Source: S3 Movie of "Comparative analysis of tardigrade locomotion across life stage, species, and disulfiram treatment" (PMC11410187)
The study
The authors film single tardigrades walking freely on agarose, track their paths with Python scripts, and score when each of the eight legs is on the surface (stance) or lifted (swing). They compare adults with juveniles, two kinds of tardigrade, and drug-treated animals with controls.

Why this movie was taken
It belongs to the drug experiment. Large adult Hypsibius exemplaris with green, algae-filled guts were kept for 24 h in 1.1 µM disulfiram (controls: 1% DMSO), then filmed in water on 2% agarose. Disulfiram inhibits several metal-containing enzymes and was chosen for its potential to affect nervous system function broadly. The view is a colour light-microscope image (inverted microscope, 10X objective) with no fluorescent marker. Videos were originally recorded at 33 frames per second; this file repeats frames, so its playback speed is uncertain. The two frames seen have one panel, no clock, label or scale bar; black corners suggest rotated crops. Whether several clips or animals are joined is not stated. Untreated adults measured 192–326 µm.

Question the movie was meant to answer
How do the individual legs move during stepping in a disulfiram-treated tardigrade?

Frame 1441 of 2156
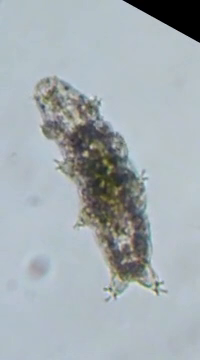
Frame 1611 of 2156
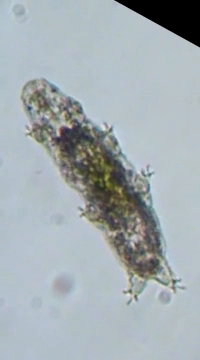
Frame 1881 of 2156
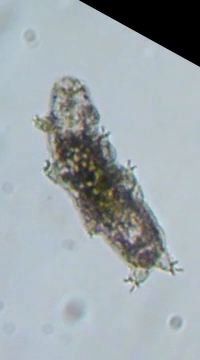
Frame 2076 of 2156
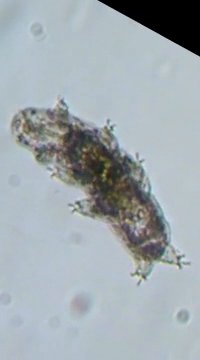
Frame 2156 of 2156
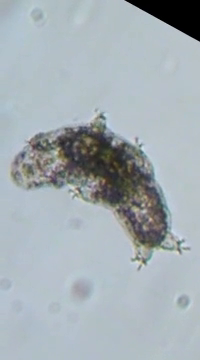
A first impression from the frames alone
One third leg skips a step: its partner and the rear legs step while it holds for about 440 frames. Seen: the favoured-side third leg re-plants between 1540 and 1601. Its claws then stay near the same spot, relative to a background speck, through 1971 and 2032, and swing only before 2076. Its partner re-plants between 1540 and 1601 and again between 1725 and 1786, so it swings twice with no swing of the favoured-side leg in between. The rear legs also re-plant during this hold. The notes report third legs swinging in turn, and close third/opposite-rear coupling in straight walking; this is a clear exception to both. Inference: left-right and diagonal coupling may be soft and abandoned when the animal slows and steers. Local load or stance feedback may then hold one leg while other segments keep cycling. Known: in many walking animals, load signals can delay the stance-to-swing switch. A drug effect cannot be judged without controls.

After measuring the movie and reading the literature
One leg waits while its partner steps twice
In one drug-treated water bear, a third leg stayed planted while the opposite third leg took one extra step, but about half of that long wait was the animal stopping, and the same uneven order occurs earlier in this movie and, for other leg pairs, in the paper's chart of an untreated animal.

The first reader saw a treated tardigrade keep its left third leg planted while its partner and rear legs stepped. That is real, as one event in one animal. With the image registered to the background (two specks agree), the claws stay near one foothold from about frame 1565 to 2045, apart from a slow drift of 6-7 pixels. The tracker that reports this hold loses its match when the leg visibly lifts at about 2053. The right third leg makes two true swings, near 1580 and 1735. The rear legs also step twice each, right near 1625 and 1712, left near 1650 and 1790.

Two corrections follow. First, the hold has two parts. Until about 1800 other rear-half legs are stepping, and the left third leg does miss a turn. After about 1805 the right third leg and both rear legs also stand, and only the front half moves. Forward progress falls from 23 to under 3 pixels per 60 frames. Roughly half of the hold is a halt. Second, it is not unique. A kymograph of leg protrusion shows the right third leg swinging at 965 and 1145, between left swings at 920 and 1200. Two of five left intervals contain two right swings; three of five contain one.

The cause is untested: no control animal could be scored, because the second movie was too coarse. The best-supported reading, about 70%, is ordinary uneven left-right order in a slow walker, lengthened by a halt. The paper reports broad left-right timing, broadest at low speed. Its raster of one untreated adult shows, by my reading, two such sequences in the first and second pairs. Its third pair, however, is nearly one-to-one. Also against this reading, the left leg was already rearward by 1700, before the halt, while three other rear-half legs still stepped, and this interval is the longest of five.

Steering gets mixed support. Both double steps fall around left bends, but the axis is flat when the extra step happens and bends left about 200 frames later. Load feedback cannot be tested from these pixels. A drug cause for the skip is unlikely, since phase offsets match controls, though the drug may explain the halt.

What is left is one soundly measured instance of a kind already plotted for this species. An anchor role for the inner third leg is not excluded, but it rests on a single case.

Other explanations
1. Steering holds the inner L3 as a pivot. Test needed: last steps before many left and right turns; not run (one turn scored). FOR: L3 is on the inner side of the final bend; the earlier double step (965 and 1145) also brackets a left bend near 1106-1133 (a check and the supplied frames). AGAINST: the axis is flat at 33-35 degrees during the extra R3 step, goes the other way to 29 degrees by about 1900, and bends left only after about 1960. The paper links left-right lag asymmetry to turning only weakly (rho -0.15). About 0.25 as a contributor (contributors overlap, so figures need not sum to 1).
2. Load or stance feedback delays the lift. FOR: known in walking arthropods. AGAINST: no evidence here; no load measure, and the claw is already rearward, where a lift would be expected. Untested; about 0.15.
3. Disulfiram effect. FOR: treated animals are slower, walk 53% versus 88% of the time and have longer stances, so the drug could explain the halt. AGAINST, for the skip: phase offsets and coordination patterns do not differ from controls, and uneven order is plotted for an untreated animal in other leg pairs. Not tested in controls by me. About 0.1 for the skip.
4. Missed swing or registration artefact: about 0.04.
5. Claw stuck to the substrate: not excluded; about 0.05.

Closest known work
Nearest, PMC11410187 (opened): same species and same movie; broad, speed-dependent left-right phase, and a Fig 2B raster with partner-twice sequences in other leg pairs. What is left as new is only this instance: a third leg, in a treated animal, running into a halt.
PMC8427173 (opened, passages): panarthropod review including Hypsibius; same neighbour rules, contralateral offset given as constant near 0.5 in forward walking. Differs: averages, no skipped steps.
PMC13723402 (opened, passages): stick insects; inner/outer asymmetry of step types grows with turning. Differs: insect, step types rather than skipped steps.
PMC4894755 (opened, but only bibliography passages returned; abstract): side-specific control in turning stick insects. Differs: insect.
PMC6598772 (not opened, search abstract only): fly stance duration and asymmetric variability.
The original tardigrade gait paper (ref 17, Nirody et al. 2021) was searched for and not found in the open collection, so it is unread.

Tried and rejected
A missed brief swing was rejected by registered tiles and claw tracking. R3's second step as a slip was rejected. Speck drift as a cause was made unlikely by agreement of two specks. The event as a unique exception was rejected by the second case at 965/1145. A first registered crop missed the leg and was discarded. S2 kymographs were too blurred in control and drug panels to count skips, so no absence is claimed. Not run: phase statistics across treated and DMSO animals, last steps before many turns, blind rescoring. Real-time durations are not given because the file's frame repetition leaves the time scale uncertain.

